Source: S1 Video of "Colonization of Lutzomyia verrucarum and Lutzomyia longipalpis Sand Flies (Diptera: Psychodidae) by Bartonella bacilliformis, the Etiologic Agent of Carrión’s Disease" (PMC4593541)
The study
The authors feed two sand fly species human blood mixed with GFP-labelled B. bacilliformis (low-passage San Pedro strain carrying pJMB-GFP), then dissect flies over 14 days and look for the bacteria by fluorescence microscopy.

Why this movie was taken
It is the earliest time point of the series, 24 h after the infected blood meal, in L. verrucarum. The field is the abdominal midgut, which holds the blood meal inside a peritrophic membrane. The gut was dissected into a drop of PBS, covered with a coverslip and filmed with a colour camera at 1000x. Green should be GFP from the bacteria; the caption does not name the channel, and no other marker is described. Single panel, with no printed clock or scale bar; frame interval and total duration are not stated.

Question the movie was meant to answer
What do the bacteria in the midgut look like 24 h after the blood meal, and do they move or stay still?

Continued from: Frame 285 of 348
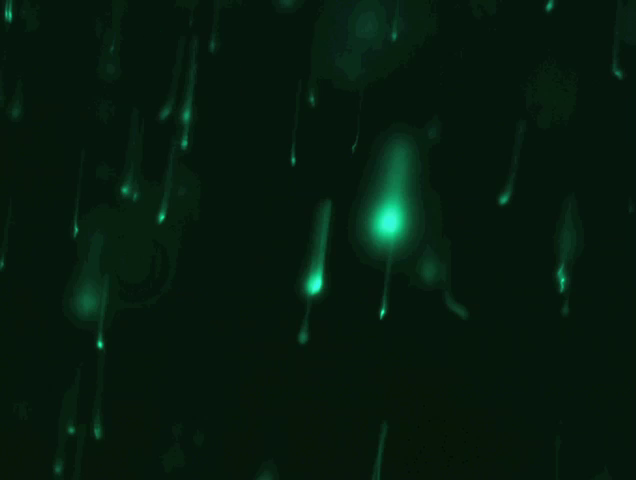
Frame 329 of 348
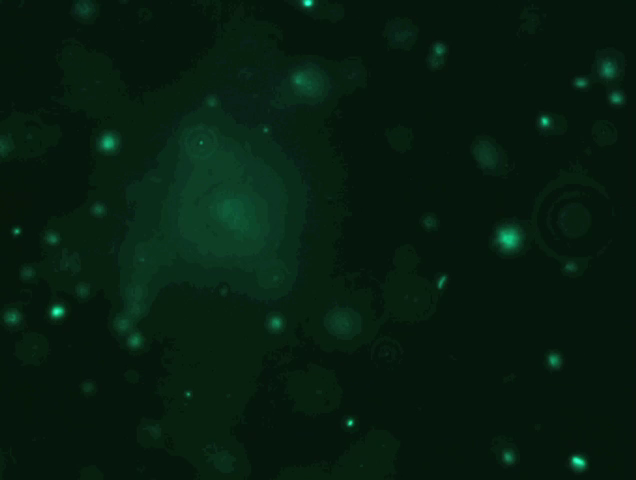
The *Bartonella* population stays dispersed through several layers of the gut contents, and most cells hold position while a few swim. Before the stage leaves the last region, a four-frame pause settles its doubtful cells. The hazy curved rod near the largest glow goes partway round a tight circle and is a swimmer, whereas the zigzag trace farther right was only two resting cells, one above the other.

After further stage moves through crowded, mostly still regions, the specimen settles on many sharp dots around a broad glow. Beside that glow, a thin rod climbs steadily for several frames while its neighbours stay put, then becomes a fading point. A short sharp rod appears farther right and turns and climbs among fixed neighbours; both are probably swimming. Changes of focus turn many other dots into soft or ringed discs in nearly the same places, so they have neither vanished nor lost GFP. A small group at the lower left border of the glow keeps its arrangement, probably held by meal debris or tissue.

The broad glow arrived with this region and spreads and dims on refocusing, as expected of an out-of-focus source in the specimen, perhaps a deep aggregate or autofluorescent meal.

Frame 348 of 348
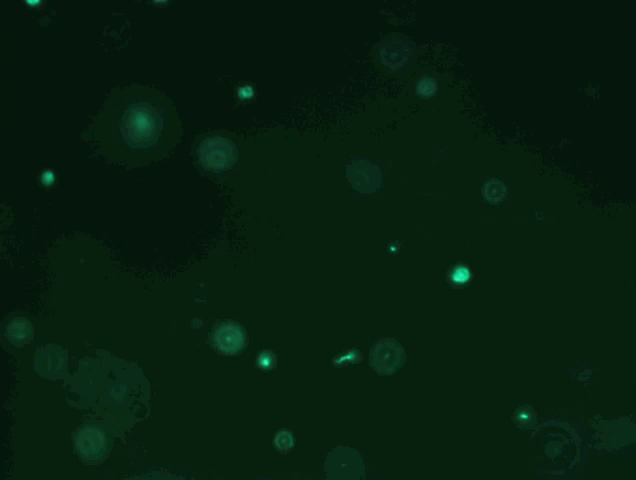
The *Bartonella* population ends as it began: most cells stay put while some swim. When the stage pauses beside two intense bodies, a tapered rod below them moves along a short curve past a compact cell. After a refocus that cell carries a hazy, angled extension, probably because the rod or another cell has come up against it. Other small cells shift in different directions while neighbours and soft discs hold position, so flow or refocusing is an unlikely sole cause, although some newcomers could have risen from another depth.

As the stage leaves, the larger body draws several separate parallel lines, so it contains multiple bright points. This favours a bacterial aggregate over uniform autofluorescence here, although meal material may hold it together.

The last, sparse region contains singles at several depths. Between the final two frames a hazy oval becomes a sharp, kinked rod beside neighbours that stay as they were, so it has probably swum up into focus. Overall, the movie shows mainly dispersed bacteria, some motile at 24 h, with occasional clumps; it does not establish growth or escape from the peritrophic membrane.

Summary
In sand flies, a blood meal is enclosed by a peritrophic membrane and digested by proteases, so swallowed bacteria must survive there and later escape. This movie samples *Bartonella bacilliformis* 24 h after feeding. Only frame numbers give times, because the frame interval is unknown.

GFP-labelled cells began as defocused glows (frame 1) and resolved into dots, short rods and close pairs within a few frames. Most held position while a few swam along winding or looping paths (frames 11, 59). Some of these swimmers stopped for a few frames and set off again (frames 36 to 43, 58 to 62). The stage then carried the specimen through many regions, with pauses long enough to follow swimmers in most of them. Swimmers were a small minority in crowded regions (frames 129 to 140, 230 to 278) and about a third to more than half of the sharp cells in sparse ones (frames 173 to 176, 208 to 222, 281 to 289).

The mixed behaviour persisted to frame 348 with no clear trend in time. Brightness changes came from focus and stage motion, not from any demonstrable change in GFP. Flagella probably drove the swimming but were not visible; *B. bacilliformis* carries them at one pole (PMC6434794).

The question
The movie largely answers the question. At 24 h the bacteria are mainly dispersed singles and close pairs at several depths (frames 11, 230, 348), with occasional clumps. Still cells look like compact dots or short rods. Swimmers look longer and wavier, partly because they travel and wobble during the exposure, so length in this movie is a poor guide to shape.

Both behaviours occur: most cells stay still or jostle, while a minority swim. Between successive frames, about 15% of sharp cells changed place where there were 30 or more in view, and about half where there were fewer. These counts are rough, since cells crossing the focal plane also register as moving. The best evidence comes from tracks among fixed neighbours (frames 20 to 62, 68 to 83, 230 to 278).

Unknown timing prevents measuring speed. Stillness does not show death. Dissection and the PBS mount may have freed or redistributed cells, so their motility and position inside the intact meal remain uncertain.

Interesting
1. Swimmers run, pause and run again, often on a new heading (frames 36 to 43, 58 to 62, 240 to 244), and some circle on paths only a few body lengths across (frames 30 to 62). Circling suggests swimming against a surface, as in other bacteria (PMC5155295). If cells do this beside the peritrophic membrane, pauses could be first steps toward sticking to it. I am confident of the pauses, but not of their cause. Timed tracking of wild-type and flagellin mutants near labelled membrane would test it.

2. The moving share is higher where bacteria are few (frames 173 to 222) than where they are plentiful (frames 129 to 140, 230 to 278). Meal debris or membrane may hold cells in the crowded places while swimmers disperse into open fluid. I am moderately sure of the difference, less so of the reason, since only a few sparse regions were filmed and the dissection may have made them. Mapping motility against labelled membrane and meal in undisturbed guts would test it.

3. Bright bodies sit among the dispersed cells. One cluster resolves into several points (frames 138 to 140), and another drew several parallel lines as the stage left (frame 345), suggesting multiple bacteria. Clumps could be adherent cells or early microcolonies. I am moderately sure for those two, but less so for the hazier glows. Confocal imaging of intact guts with membrane staining and GFP-negative controls would test it.

